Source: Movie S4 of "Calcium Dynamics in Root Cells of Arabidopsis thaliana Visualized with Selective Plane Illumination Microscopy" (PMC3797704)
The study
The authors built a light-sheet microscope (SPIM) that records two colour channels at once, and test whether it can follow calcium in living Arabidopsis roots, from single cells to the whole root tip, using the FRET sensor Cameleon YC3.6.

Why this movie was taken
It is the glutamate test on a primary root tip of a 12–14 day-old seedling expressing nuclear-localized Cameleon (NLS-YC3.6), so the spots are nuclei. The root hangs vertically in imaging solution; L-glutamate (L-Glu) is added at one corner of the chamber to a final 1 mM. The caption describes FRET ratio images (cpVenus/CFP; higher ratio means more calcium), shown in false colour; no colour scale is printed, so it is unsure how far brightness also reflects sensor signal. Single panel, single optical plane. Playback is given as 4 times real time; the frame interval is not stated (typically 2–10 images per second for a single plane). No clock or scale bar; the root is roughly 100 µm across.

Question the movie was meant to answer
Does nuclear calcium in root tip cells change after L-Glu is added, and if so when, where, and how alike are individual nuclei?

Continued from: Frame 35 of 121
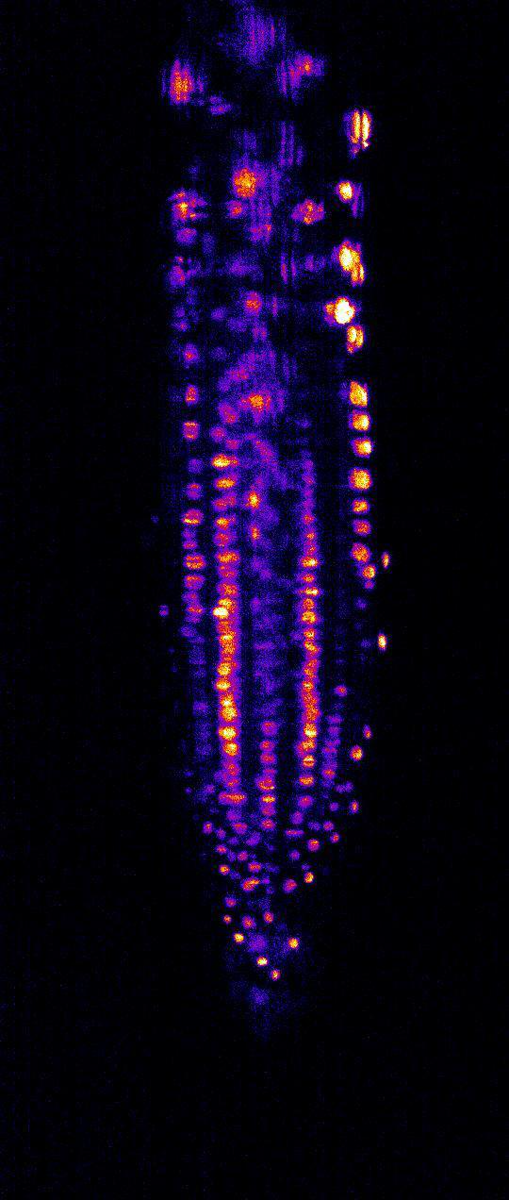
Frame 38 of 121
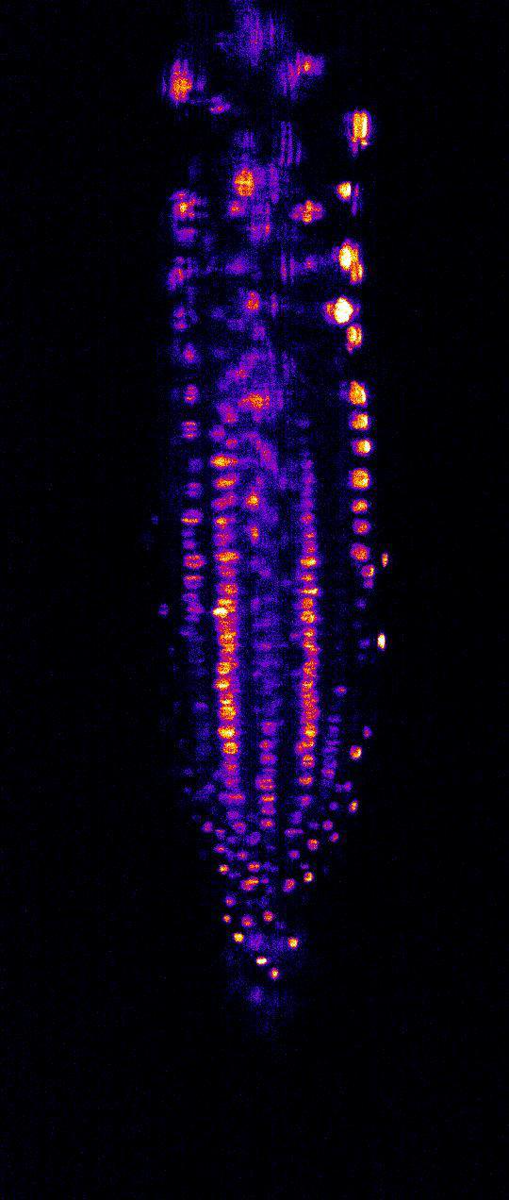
Calcium recovery is deepening in the lower meristem, while the middle of both stele-flanking files has only just begun to dim. At the lowest ends of these files the fall is clear, and somewhat greater in the one nearer the epidermal flank. The column above the stem cell niche and the short file inside the epidermal flank continue down, the outer file on the opposite flank loses most of its remaining gain, and the lower epidermal nuclei fade a little. The root is still, so these changes are unlikely to come from cells leaving the plane.

The decline is much slower than the jump of the first lateral root cap nucleus. Removal probably only modestly exceeds a dwindling calcium entry. At the same height the outer file is nearly recovered while the inner one is still high, so distance from the tip does not set the timing alone; later arrival of L-Glu, channel sensitivity or pump capacity may also differ between layers. One very bright nucleus in the farther file and one on the outer flank stay near the display ceiling, which could hide a fall. In the elongating zone, the most shootward outer nuclei remain far above their starting level, and one large inner nucleus near the epidermal flank has begun a gradual rise in place.

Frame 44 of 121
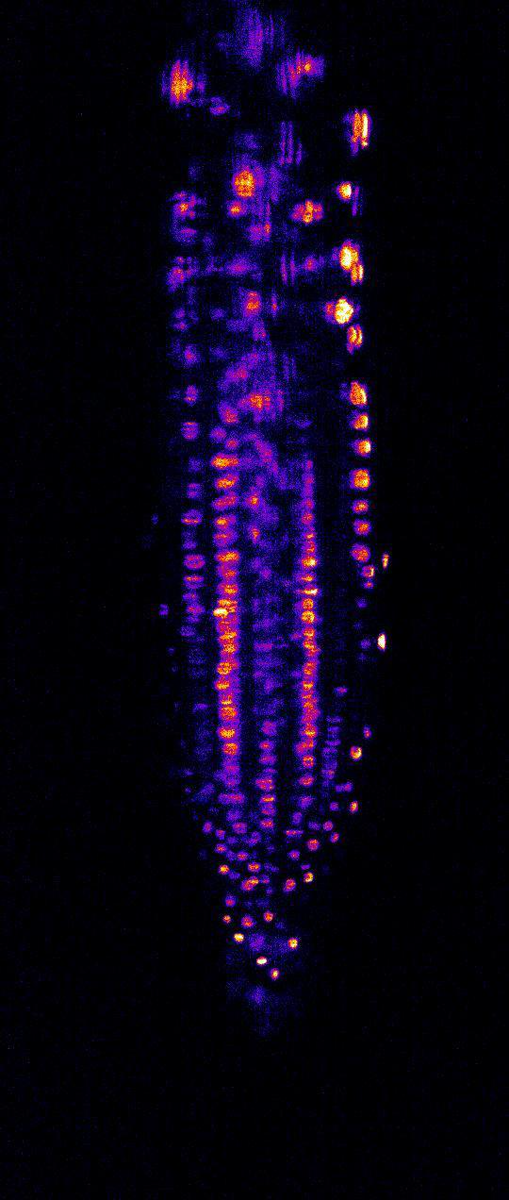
Calcium is now falling through the mid-meristem and the epidermal flank, but it is still high or rising in the last cells to respond, in the elongating zone. Nuclei along the epidermal file dim gradually, including some of the large, very bright ones in its elongating part. The lower and middle parts of the farther stele-flanking file weaken, and the outer file beyond it is back near its starting level. Inside the stele, the two nuclei that rose earlier fade in place.

Farthest from the tip, outer nuclei opposite the epidermal flank reach about 2.5 times their starting signal, and at least two large inner nuclei lower in the elongating zone keep brightening in place, to about one and a half times theirs. The response has therefore travelled shootward and inward well after the cap recovered. Slow L-Glu diffusion through the walls or a later signal from neighbouring cells could explain this delay.

Most cap nuclei now change little, suggesting that they are nearing a new resting balance. Bleaching could contribute to the epidermal decline, but it cannot explain the nuclei that rise. The isolated bright nucleus on the outer flank also stays bright, so it may carry more sensor or remain saturated.

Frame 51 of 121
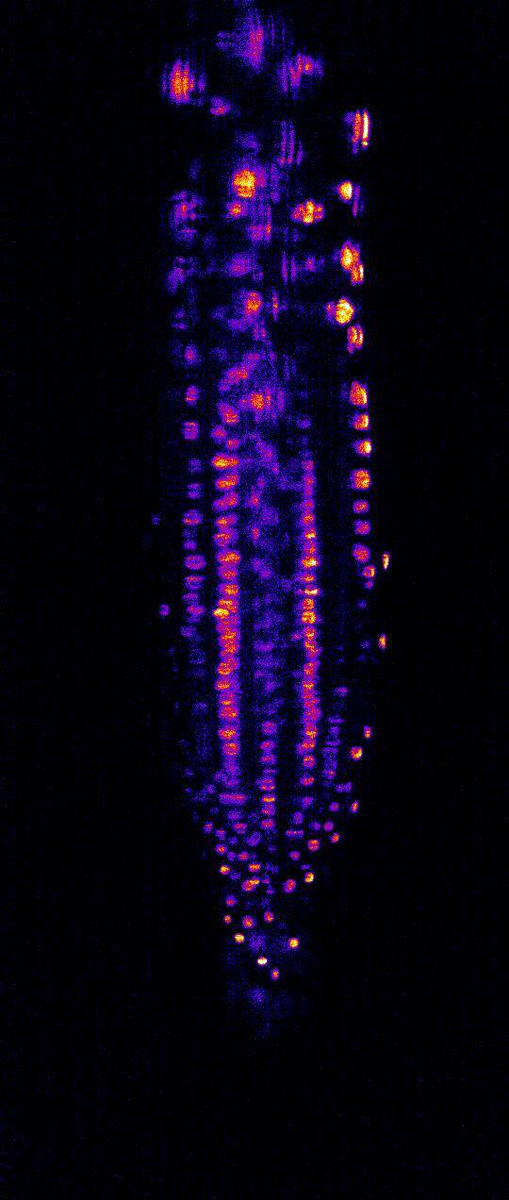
Calcium is still slowly returning toward rest in the meristem, while the late rise in the elongating zone is at its peak. At least two of its large inner nuclei have brightened further in place, to about 1.7–1.8 times their starting signal, and the brightest inner one gains a little too. The outer nuclei farthest from the tip have now started to dim. These inner cells therefore do respond to the stimulus, only much later and more weakly than the cap, and their rise again argues against uniform bleaching.

The upper stele keeps fading, and the two nuclei that had responded there are now hard to pick out from their neighbours, so their calcium is probably close to its starting level. The stele-flanking files and the epidermal file weaken gradually, so removal seems to exceed entry by a small margin. The isolated nucleus on the outer flank leaves the display ceiling and dims over a few frames. Late calcium recovery could do this, but this surface nucleus had vanished during the jolt, so a slight slip out of the plane is at least as likely. Cap nuclei show no second rise, consistent with channels that remain desensitized if L-Glu is still present.

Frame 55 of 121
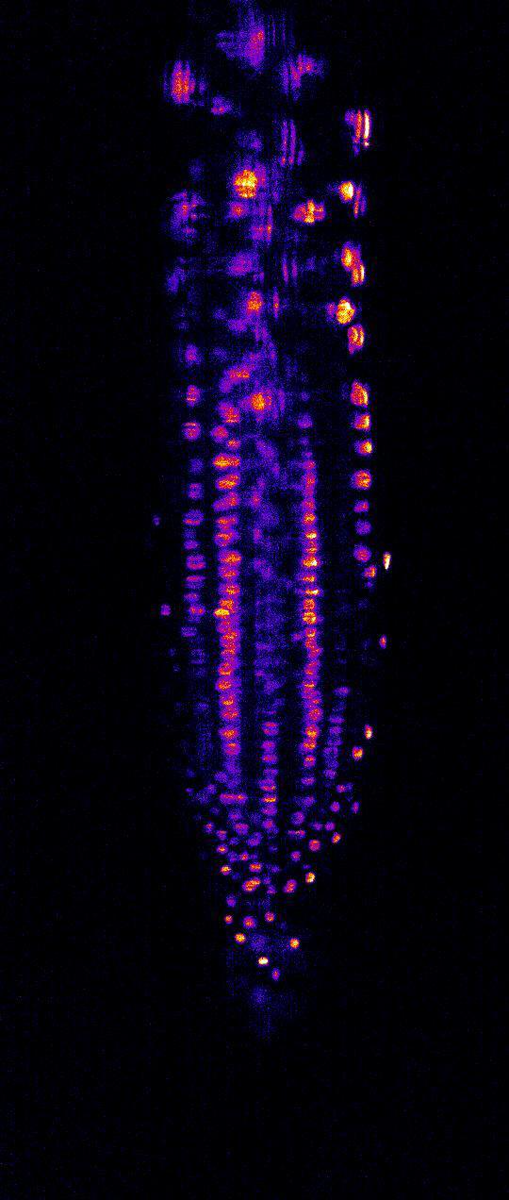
Calcium in the root tip is in the slow tail of its recovery: the cap and outer meristem are near a balance between entry and removal, while the stele-flanking files and the late elongating-zone cells still carry some excess. The large inner nuclei of the elongating zone have just begun to dim from their peak, and the outer nuclei farthest from the tip fall clearly, so calcium removal has now overtaken entry there too. The stele-flanking files weaken slowly, although the top of the nearer one brightens.

The isolated outer-flank nucleus keeps dimming, to about half its level before the jolt, while its neighbour nearer the elongating zone regains brightness after an earlier dip. The whole root shifts very slightly toward this flank over the same frames. For the first nucleus, falling well below its own resting level is easier to explain by a partial slip out of the light sheet than by calcium clearance; the neighbour, and the top of the nearer stele-flanking file, could be slipping in. The cap shows no renewed rise.

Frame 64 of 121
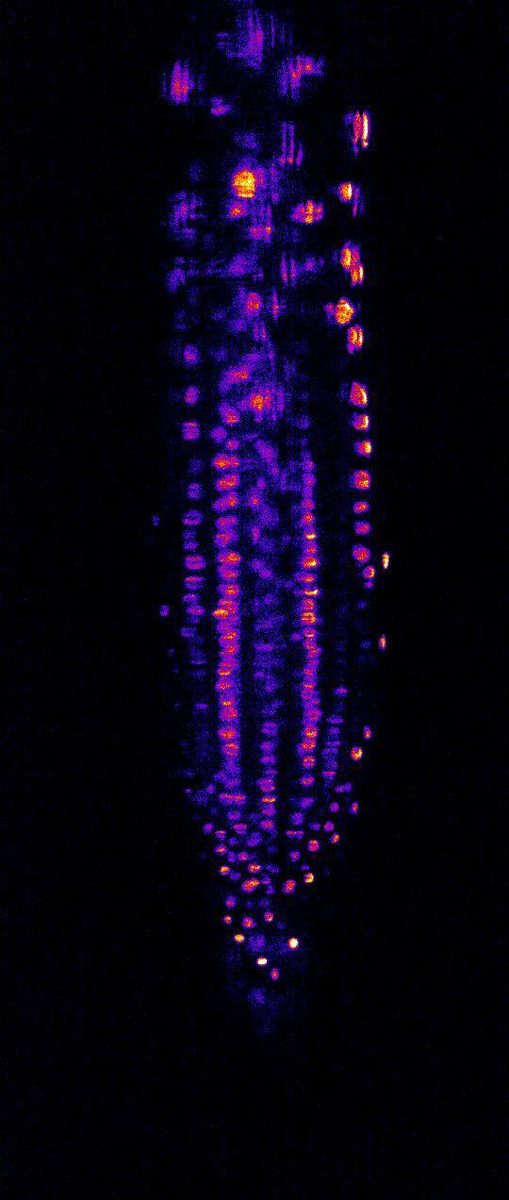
Calcium in the meristem and elongating zone keeps sinking slowly toward rest, while a few surface and cap cells go their own way. Both stele-flanking files dim further, to a similar degree, so the cells that held calcium longest are also recovering, with removal only just exceeding entry. The large inner elongating-zone nucleus near the epidermal flank, which peaked late, is on its way down as well, and the outer nuclei farthest from the tip have lost most of their gain. This is probably the end of the same response in its last cells, since each had first risen in place.

One low cap nucleus climbs over several frames to the display ceiling, but only back to the level it had before the response. A lateral root cap nucleus higher on the epidermal flank fades, and the isolated outer-flank nucleus that had been dimming regains some brightness. These opposite, unshared changes could be late calcium changes in single cells, but small shifts through the light sheet would also explain them. They do not amount to a second root-wide response. Uniform bleaching would not explain the nuclei that brighten.

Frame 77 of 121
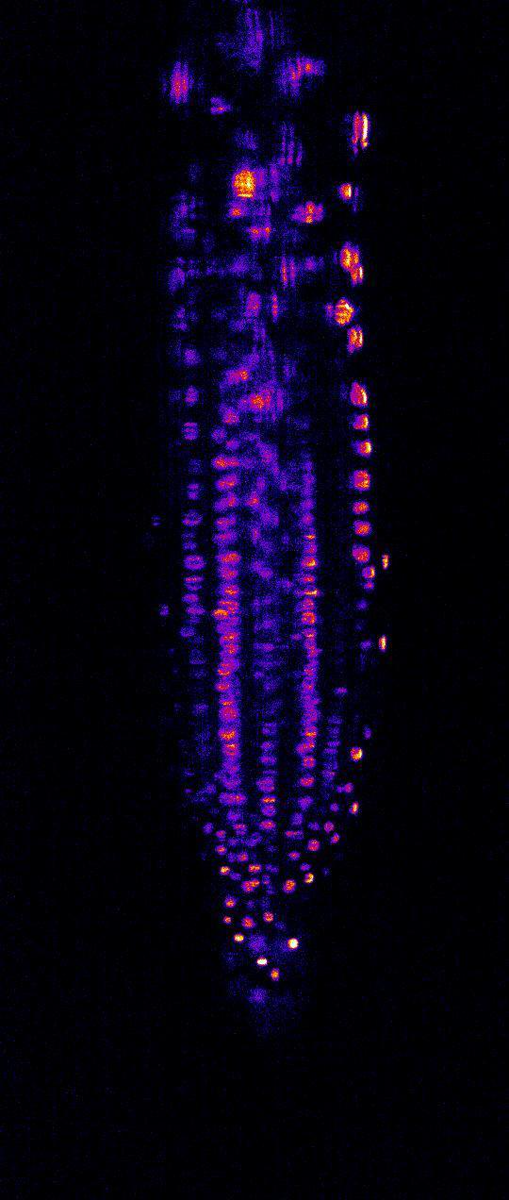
Most root tip cells now sit close to a steady calcium balance, and no second L-Glu response has appeared. The middle and lower parts of the stele-flanking files sink only slightly further, so any remaining excess of removal over entry is small; the top of the nearer file falls more clearly, back to its starting level. The large inner elongating-zone nucleus near the epidermal flank that responded last is also almost at its starting level, so the transient is ending even in the latest cells. Slow bleaching or slight defocus could account for part of this tail elsewhere.

Two neighbouring surface cells on the epidermal flank, probably lateral root cap, still behave oppositely. The isolated nucleus keeps brightening, while its neighbour nearer the elongating zone climbs briefly to the display ceiling and then drops. The neighbour has dipped and recovered before, so these swings look more like surface nuclei tilting in and out of the light sheet than late calcium clearance, although small independent calcium changes remain possible. The renewed rise also weakens any reading of the isolated nucleus's dimming as simple recovery. One of the lowest cap nuclei brightens modestly without recruiting its neighbours, so no signal appears to be spreading between cells.

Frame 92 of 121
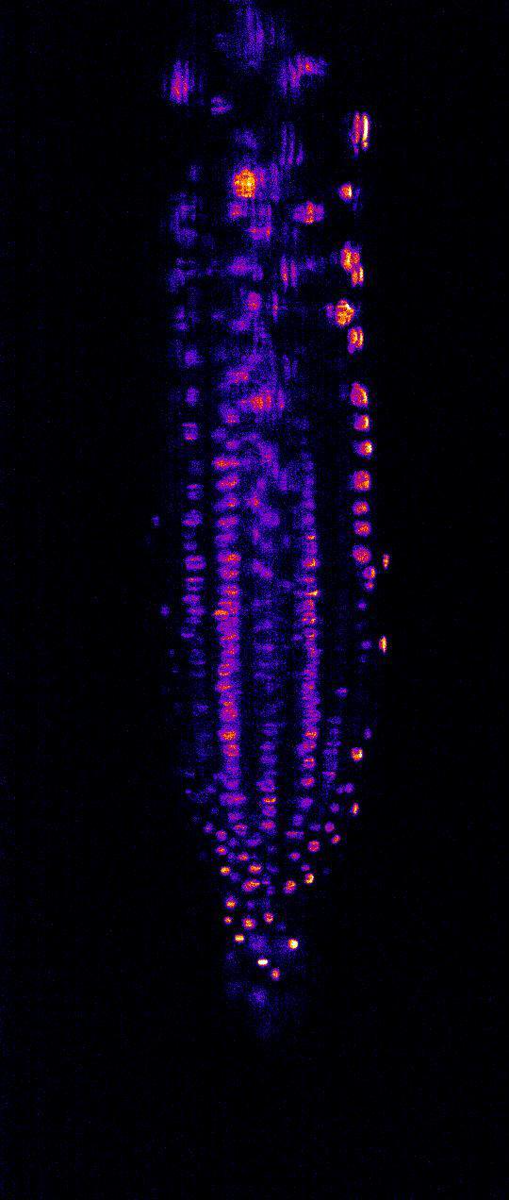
The root tip is now in a nearly steady state: calcium entry and removal look balanced in almost every cell, and no zone rises again. The cap, both stele-flanking files and the stele hold their levels to within flicker or sink only marginally. The upper epidermal and inner elongating-zone nuclei also stay almost constant, so any bleaching over this interval must be small.

If L-Glu is still at the root, as expected, this long quiet phase supports a single transient followed by desensitization, rather than repeated calcium oscillations. It does not prove it, because the movie shows neither the local L-Glu level nor a second addition to test whether the channels can reopen.

The isolated outer-flank nucleus no longer brightens and looks slightly dimmer, so its earlier gain was not the start of a sustained second response; a small single-cell fluctuation or a slip through the light sheet remains possible. The brightest low cap nuclei stay near the display ceiling, which could hide modest changes.

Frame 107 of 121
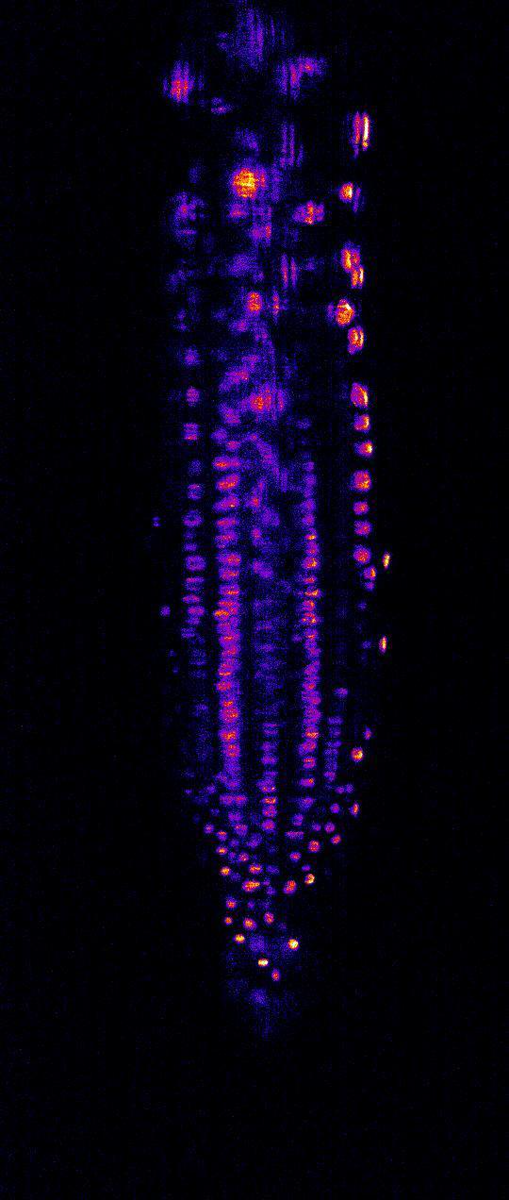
The root tip remains in its quiet balance after the transient: the cap, both stele-flanking files and the stele hold their levels to within flicker, or sink very slightly, so calcium entry and removal are still nearly matched. The elongating zone also stays almost steady. One inner nucleus there regains brightness, roughly to its starting level, and another nearby looks slightly dimmer; these opposite changes fit a slow shift through the light sheet better than a late response to L-Glu.

On the epidermal flank, the surface nucleus nearer the elongating zone, which had fallen from the display ceiling, regains some brightness. Like its partner, it fluctuates up and down, through small single-cell calcium changes or because a surface nucleus slips in and out of the plane. Neighbouring epidermal nuclei do not follow, so nothing suggests a signal spreading from it.

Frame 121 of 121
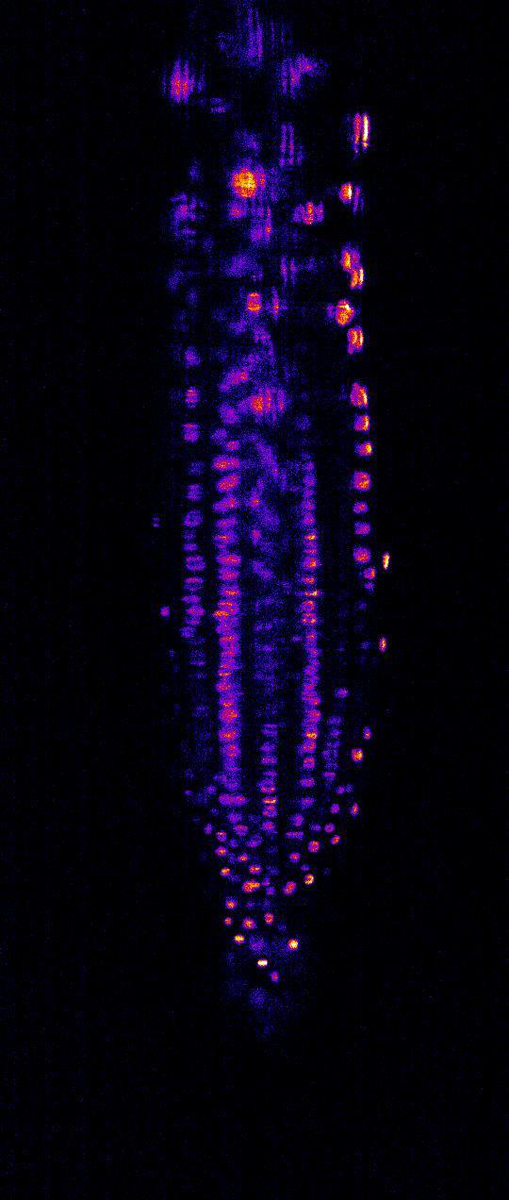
The root tip ends the movie in the same quiet balance: calcium entry and removal stay closely matched, and no cell group starts a second rise. The cap, stele-flanking files, stele and elongating-zone nuclei hold to within flicker or fade marginally, which slow bleaching could also explain. The isolated outer-flank nucleus dims again while its neighbour stays bright, so these surface cells still vary without recruiting others.

Over the whole movie, nuclear calcium rose once: first around the cap and niche, then along the outer layers and lower meristem, later in inner files, and last in the elongating zone, where some inner nuclei peaked after the cap had recovered. Recovery followed roughly the same order, tip first and outside in. If the earlier jolt was the L-Glu addition, the response followed about five frames later; a mechanical contribution is unlikely to explain it, because a gentler jolt of the same root in the eATP movie gave no prompt rise, but only a mock addition would exclude it. Local exposure, channel sensitivity and pump capacity probably shaped the pattern. Desensitization remains the likeliest reason for the single transient, but only a second L-Glu addition could test it.

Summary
Root cells keep free calcium low by pumping it out of the cytosol. In other work, external glutamate opens calcium-permeable channels in roots (PMC4783324), and nuclear calcium often rises with the cytosol, though the two can differ (PMC5613247). Here, each nucleus reports for its own cell. Times are frame numbers, as the interval is unknown.

The root rested through frame 10, then jolted at frames 11–12, probably from the L-Glu addition, and was back in its old plane and at its old signal levels by 15. Nuclear calcium then rose around the cap and stem cell niche (half-risen by about 17), in the outer layers and lower meristem (17–20), and in the inner, stele-flanking files (20–25). It came last in the elongating zone, where the most shootward outer nuclei peaked near 45 and some large inner ones near 48. Recovery ran in roughly the same order, from the tip shootward and from the outside in: half-recovered in the cap by about 29, in outer meristem layers by 34–36, and in the middle of the stele-flanking files by 50–56. Frames 77–121 show a near-steady balance, about 5–10% below the starting signal, which slow bleaching could explain. Channel desensitization could explain the single transient, but was not tested.

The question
Largely answered for this root. Nuclear calcium very probably rose once and fell again: about 70% of the nuclei followed gained at least half of their starting signal, in place, which neither movement nor bleaching explains well. Nuclei shared one pattern but differed in onset, size and duration. Nearly all cap and outer-layer nuclei responded strongly; most large inner nuclei of the elongating zone changed little, yet a few rose late, to 1.5–1.8 times their start. The link to L-Glu is not proven, because the addition is unmarked and there is no mock control, and added liquid can itself trigger calcium in root tips (PMC7570281). However, a smaller jolt at frame 11 of the eATP movie, in what appears to be the same root, gave no rise for more than 15 frames, and a root with cytosolic sensor also showed one tip-first transient with L-Glu. Saturation and sensor-dependent brightness prevent comparing true calcium amplitudes.

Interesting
First, the response travels both shootward and inward. The outer meristem file rises at frame 19 and is half-recovered by 34; the inner file beside it rises at 22 and stays high until about 50. Diffusion of L-Glu through the walls could set this delay: in leaves, diffusing amino acids activate GLR3.3 as they pass (PMC9586480). Signalling between cells is an alternative. The order is clear, the mechanism is a guess. Uniform perfusion with a tracer, and *glr* mutants, could separate these.

Second, two neighbouring stele nuclei about double between frames 19 and 22, peak near 25 and fade by 51, while most around them gain much less. They may belong to a sensitive cell type or be better connected to responding neighbours. I am confident of the change, not the cause. Cell-type markers, three-dimensional imaging and raw ratios would test this.

Third, in the eATP movie the rise also starts near the tip, but much of the meristem stays elevated for tens of frames. The tip-first order is therefore not special to glutamate, whereas the quick recovery here is not forced by the sensor or by bleaching. It fits calcium entry that switches itself off, as expected from desensitization. L-Glu washout, a second pulse and calcium pump mutants would help, alongside mock additions.

